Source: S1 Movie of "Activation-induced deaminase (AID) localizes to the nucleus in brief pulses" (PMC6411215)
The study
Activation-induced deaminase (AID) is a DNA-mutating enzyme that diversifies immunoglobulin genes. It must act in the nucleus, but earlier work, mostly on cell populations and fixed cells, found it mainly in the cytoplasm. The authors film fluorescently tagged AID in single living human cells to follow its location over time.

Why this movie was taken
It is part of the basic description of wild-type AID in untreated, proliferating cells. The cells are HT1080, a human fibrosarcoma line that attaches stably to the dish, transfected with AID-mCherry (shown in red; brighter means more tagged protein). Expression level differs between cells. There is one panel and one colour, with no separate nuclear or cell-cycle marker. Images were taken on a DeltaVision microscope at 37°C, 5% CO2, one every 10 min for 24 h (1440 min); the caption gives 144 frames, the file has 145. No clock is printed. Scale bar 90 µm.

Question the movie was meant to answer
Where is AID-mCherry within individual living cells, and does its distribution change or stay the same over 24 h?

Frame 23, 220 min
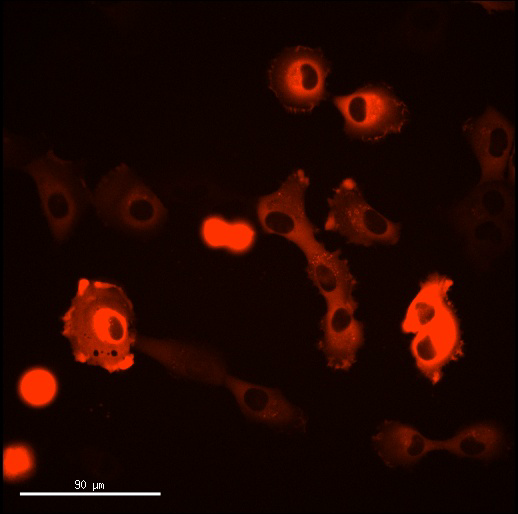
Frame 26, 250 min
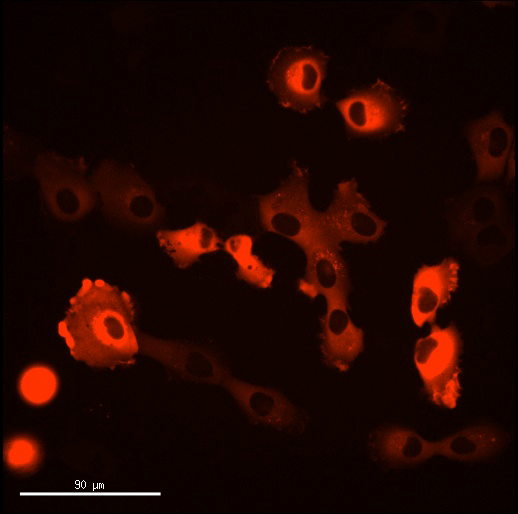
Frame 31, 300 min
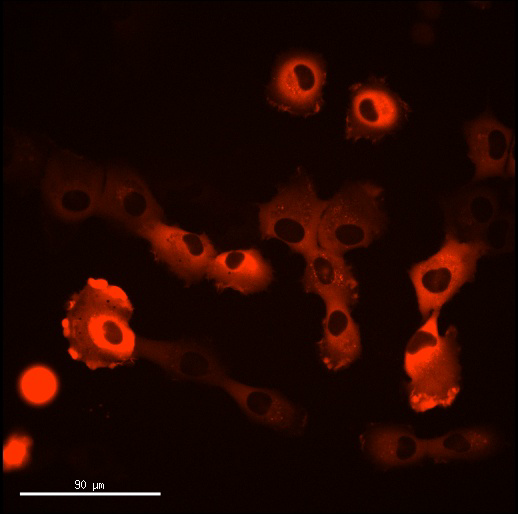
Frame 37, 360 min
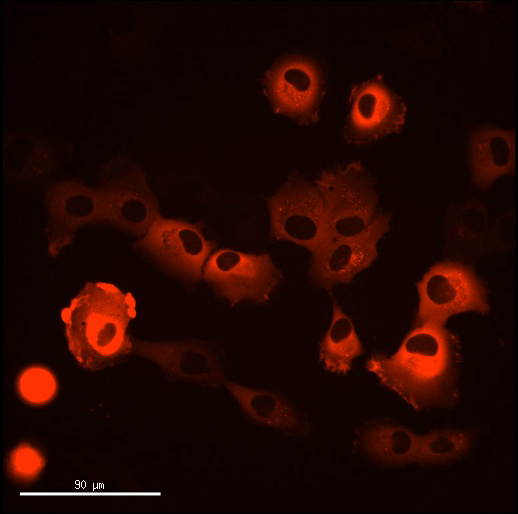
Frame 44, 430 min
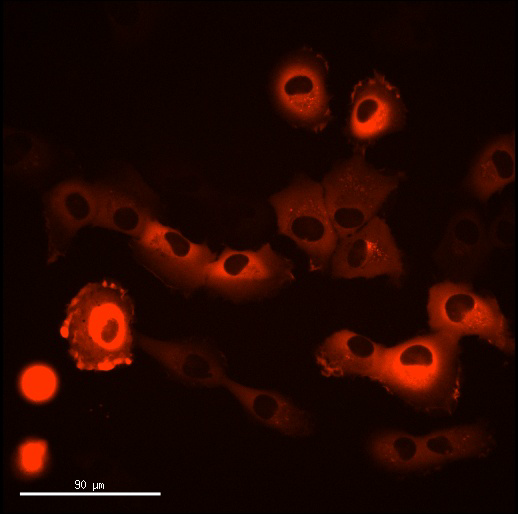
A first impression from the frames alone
A low-expressing cell loses and regains nuclear exclusion about ten or more times, with graded amplitudes. Frames: nuclear AID moves from about 0.4-0.5 of the cytoplasmic level to 0.8-1.0 at 220-230, 270-290 and 380-390 min, to about 0.7 at 510 and 530, and again at 620, 670, 790, 1060-1090, 1140, 1230, 1270 and 1300-1310 min. There is a long quiet stretch from about 810 to 1050. Inference: partial events suggest a variable-sized opening or variable transport imbalance rather than an all-or-none switch. The clustering with silence suggests the cell changes state over hours. Low signal makes the partial events less secure than the full ones.

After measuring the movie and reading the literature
A nucleus that repeatedly loses its barrier
One cell's nucleus let the enzyme AID in and cleared it again about 14 times in a day, which the paper already plots; in a few cells of companion movies such entries come with nuclear protein spilling out, so brief nuclear envelope breaks are a likely but untested cause.

The dim cell does lose and regain nuclear exclusion many times: 14 events at a fixed threshold, 13 at a stricter one, peaks 0.65-1.19 from a resting 0.3-0.45. Its linked neighbour, measured the same way, made one marginal crossing, and focus and background do not explain the events. This is one cell of one movie.

As an observation it is not new. Fig 2A has a 15-pulse timeline whose ticks follow my onsets, and the text notes bursts followed by silence. The claim that the cell changes state over hours has no support: the longest gap and the spread of intervals are ordinary for a Poisson process. The graded peaks are real, but sampling every 10 min would produce them from equal openings.

The cause is untested in S1, which has one colour. No movie carries a rupture marker. The companion movies allow one indirect test: if the barrier opens, nuclear proteins should spill out as AID comes in. In one S2 cell, ring CDT1 rose at 4 of 4 clean AID entries and nuclear CDT1 fell beyond the null at 3 of 4; no circular shift matches the correlation. A second cell agrees. Two of 38 AID-low tracks, one blebbed, spilled CDT1 in four events without visible AID. In S10, the one event I measured shows AID-F193A falling as AID-GFP enters; the authors report 94% synchrony over 31 events and leave the mechanism open. Fig 1B also shows CDT1 falling during a pulse.

Other measurements went the other way. Ten of 15 automatic AID rises in S2, in four tracks I did not vet, showed no CDT1 drop. A cell in S3 held AID up to 1.9 times the cytoplasm for about 50 min with only a 10-14% CDT1 dip. Several peaks exceed equality, which a plain hole does not predict. One S10 cell near debris showed AID rises without a clear F193A fall. AID retention or import may therefore add to, or in some cells replace, leakage.

Transient envelope rupture is known in cancer cells and lasts minutes to an hour; the text of the source paper does not raise it. A reversible failure of transport with an intact membrane would look the same here. H56A and P53 movies were viewed, not measured.

Verdict: observation confirmed and already plotted; clustering not supported; loss of the nuclear barrier shown in a few companion cells, and rupture in the S1 cell likely, about 65%, but inferred.

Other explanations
A. AID-specific regulated pulses (authors' framing): about 20% for the S1 cell. For: 10 of 15 S2 rises without CDT1 loss (unvetted), S3 N/C up to 1.87, peaks above 1. Against: CDT1 spill at 4 of 4 clean entries in S2 cell 16; F193A loss; CDT1 spills in 2 AID-low tracks.
B. Reversible transport or pore failure without membrane rupture: about 12%. Would move several proteins together; not excluded by any image here.
C. Focus, overlap or lifting: about 3%. Neighbour flat, focus and background uncorrelated.
D. Hours-long state change: the intervals give no evidence for it.
E. Graded peaks from different opening sizes: possible, but 10-min sampling of events of about 10-30 min also gives graded peaks; not separable.

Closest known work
PMC6411215 (opened): same cell and events, read as AID pulses. PMC8750110 (opened, passages only): review; transient nuclear envelope rupture lasts minutes to an hour, is repaired by ESCRT-III, cites Vargas 2012, Denais 2016 and Raab 2016, and mentions APOBEC attack on DNA after rupture. What is left as new: the CDT1 spill at AID entries in S2 and the spills in two AID-low tracks, as an alternative to AID-specific pulsing. Not opened: PMC13761373 (abstract opening: blebs lead to multiple ruptures), PMC10933478, PMC8657813. Four searches found no paper making this link; that does not prove none exists.

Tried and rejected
Poisson tests gave no sign of clustering. Focus, background and neighbour correlations do not explain events. Automatic S3 tracking failed; one cell was followed with a seeded tracker. Automatic S10 tracking is noisy, with mitoses and saturated debris. Pooled S2 detector: 10 of 15 rises without CDT1 drop. Of 11 AID-low leak detections in 8 tracks, 4 in 2 tracks were credited; track 31 frame 97 was not convincing by eye and the other 6 were not vetted.

